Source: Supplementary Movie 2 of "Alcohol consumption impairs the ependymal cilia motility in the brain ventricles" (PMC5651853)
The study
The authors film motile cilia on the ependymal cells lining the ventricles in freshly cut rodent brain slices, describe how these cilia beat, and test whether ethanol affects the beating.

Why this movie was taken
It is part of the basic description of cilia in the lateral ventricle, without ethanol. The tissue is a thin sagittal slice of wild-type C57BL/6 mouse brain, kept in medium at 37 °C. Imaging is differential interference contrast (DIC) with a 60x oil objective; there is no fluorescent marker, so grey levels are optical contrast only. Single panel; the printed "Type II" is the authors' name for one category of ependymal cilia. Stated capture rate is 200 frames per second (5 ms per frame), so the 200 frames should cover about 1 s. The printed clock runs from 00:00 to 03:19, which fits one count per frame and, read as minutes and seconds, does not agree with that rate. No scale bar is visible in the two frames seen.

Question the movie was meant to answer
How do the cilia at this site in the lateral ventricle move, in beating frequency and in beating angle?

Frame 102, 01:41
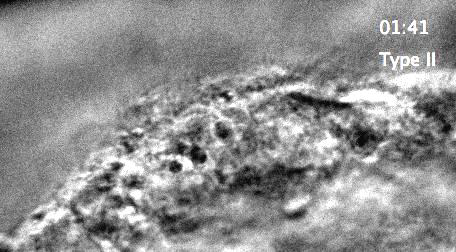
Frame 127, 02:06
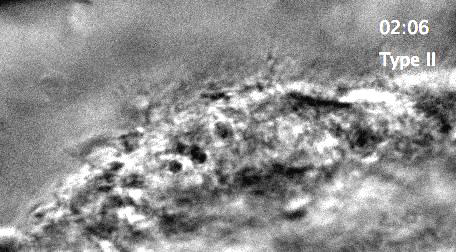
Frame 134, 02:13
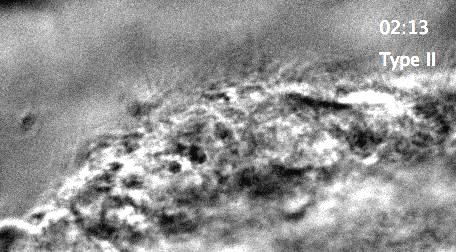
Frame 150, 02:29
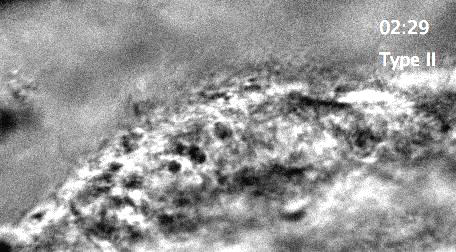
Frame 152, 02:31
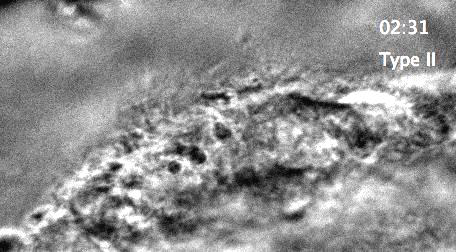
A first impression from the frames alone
One ciliary tuft stays arched for about twenty counts next to a tuft keeping a roughly 35 Hz beat. Seen: the lower bundle is arched over the same spot at frames 120, 126, 127, 131, 134 and 137, and the notes find it in nearly every count between. The upper tuft alternated steep and low about every 5.6 counts until just before, and did so again after frame 155. Known: coordinated ependymal beating normally keeps every cilium cycling. Inference: a bent hold of about 100 ms (at 5 ms per count) is a gap of several beats, so 'Type II' here includes a transient pause or very low-amplitude beating. A single frequency and angle for this site would hide it. Sampling alone cannot freeze a 35 Hz tuft at 200 frames per second.

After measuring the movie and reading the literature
Ciliary tuft stays arched as a particle passes
Once in this one-second film, one bundle of brain-ventricle cilia stayed arched for about a tenth of a second while still shifting, just as a drifting particle entered and left it; passing debris is the likelier reason than a spontaneous pause, but this was seen only once.

The cilia here sit in several tufts along a sloping ventricle wall. The first reader saw the lowest tuft stay arched for about twenty frames and read it as a pause beside a tuft keeping a 35 Hz beat.

The limits come first. This is one event in one tuft of one movie, so its cause cannot be tested. When I counted other particle events, 0 of 5 bodies passing beside the tuft were followed by an arch, and of 2 intrusions into it, 1 was.

The arch is real. After drift correction a dark curved band lies in the same place for 21 consecutive frames, 118-138, about 105 ms; the next longest run is 3 frames. No frames are repeated.

The pause is not supported. Frame-to-frame change in the zone goes up during the arch (21.5 versus 15.5), and the arch changes shape and sinks toward the tissue. The lower tuft has no reproducible 35 Hz line at any time, so "several missed beats" has no baseline, though the same analysis finds that rhythm in the adjacent tuft. Darker material may inflate the movement measure, and no rhythm was significant within the arch, so full strokes are not shown either.

The reader missed a particle. It is inside the lower tuft in 110-118, reaches the next tuft by 121, and leaves a blob there until about 150. The neighbour was therefore not an undisturbed control: its 33-35 Hz peak is below the shuffled-frame level while the particle is present and returns afterward. That rhythm also dips at other times, so the link is only suggestive.

My reading, about 60% likely, is that the particle lodged in the lower tuft for some nine frames and left the bundle displaced, perhaps with material attached, for about 100 ms. Against it, the arch outlasts visible contact, a brief intrusion at frame 90 had no such effect, and a weak persistent change at the tuft's foot in 86-105 came before the particle. The arch may instead be a debris strand (20%), and a spontaneous pause is not excluded (12%). No equivalent hold was found on the ciliary border in 0 of 5 other movies, where particle contacts were not searched for.

The paper gives Type II only as a frequency and angle class; its four figures show still frames, a map and frequencies. The nearest opened precedent is isolated tracheal cilia that, restrained at the tip, lose lateral amplitude yet keep oscillating. What remains new is one uncontrolled encounter in ependyma. Adding beads at 500 frames per second or more, and comparing contacted with uncontacted tufts, would test it.

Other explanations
1. The arch is itself a strand or film of debris, not cilia (about 20%). For: appears with the particle, darker and thicker than at other times, fades while creeping toward tissue. Against: doubled fine lines in 130-136 look like a ciliary bundle, and the same arc appears for single frames elsewhere. No marker separates the two.
2. Spontaneous pause or very low-amplitude beating unrelated to the particle (about 12%). For: 21 frames against a next longest run of 3; 0 of 5 by-passers and only 1 of 2 intrusions were followed by a hold. Against: timing, movement not reduced, no beat baseline, 0 of 5 other movies.
3. Cilia complete full strokes out of focus while an in-focus layer gives the arch (about 6%). For: thin DIC section, no z data. Against: no change of focus seen elsewhere in the field.
4. Frame repetition, drift or aliasing (about 2%). Against: no repeated frames, drift corrected; fixed aliasing should not start and stop.

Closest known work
Nearest opened: PMC6197291, single isolated mouse tracheal cilia with a bead on the tip; when an optical trap restrains the bead, lateral amplitude drops but oscillation persists. Same: restraint displaces or reduces the stroke without stopping the motor. Differs: isolated demembranated cilium, imposed load. Left as new: only one unplanned encounter of an ependymal tuft in a brain slice with a particle, cause untested.
PMC3555703 (opened): rat ependymal beat by high-speed video, 36.4 Hz at 37 C, planar stroke; mentions a suggested role in keeping debris off the ventricle wall. In the passages read, no arrest or particle contact.
PMC5510807 (not opened, search listing): micro-beads as flow tracers over nasal cilia.
PMC12779159 (not opened, search listing): simulated ciliary transport.

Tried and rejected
Stop in beating by within-window SD and frame-to-frame change: more change, not less. 35 Hz line in the lower tuft by whole and windowed spectra against shuffled frames: none reproducible, though the method finds it in the mid tuft. Oscillation of the arch band in 118-137: no significant peak (p 0.38-0.97), so neither regular beating nor a clean hold can be claimed. A 20-frame stationarity score was not specific: its maximum (0.59) is at 86-105, with brightening at the tissue edge below the arch. Sliding 31-38 Hz ratio for local rhythm loss: suggestive only. Other particle events as a test of cause: 0 of 5 by-passers and 1 of 2 intrusions followed by a hold. Searches for spontaneous pauses and debris in ependymal tufts gave no direct match.

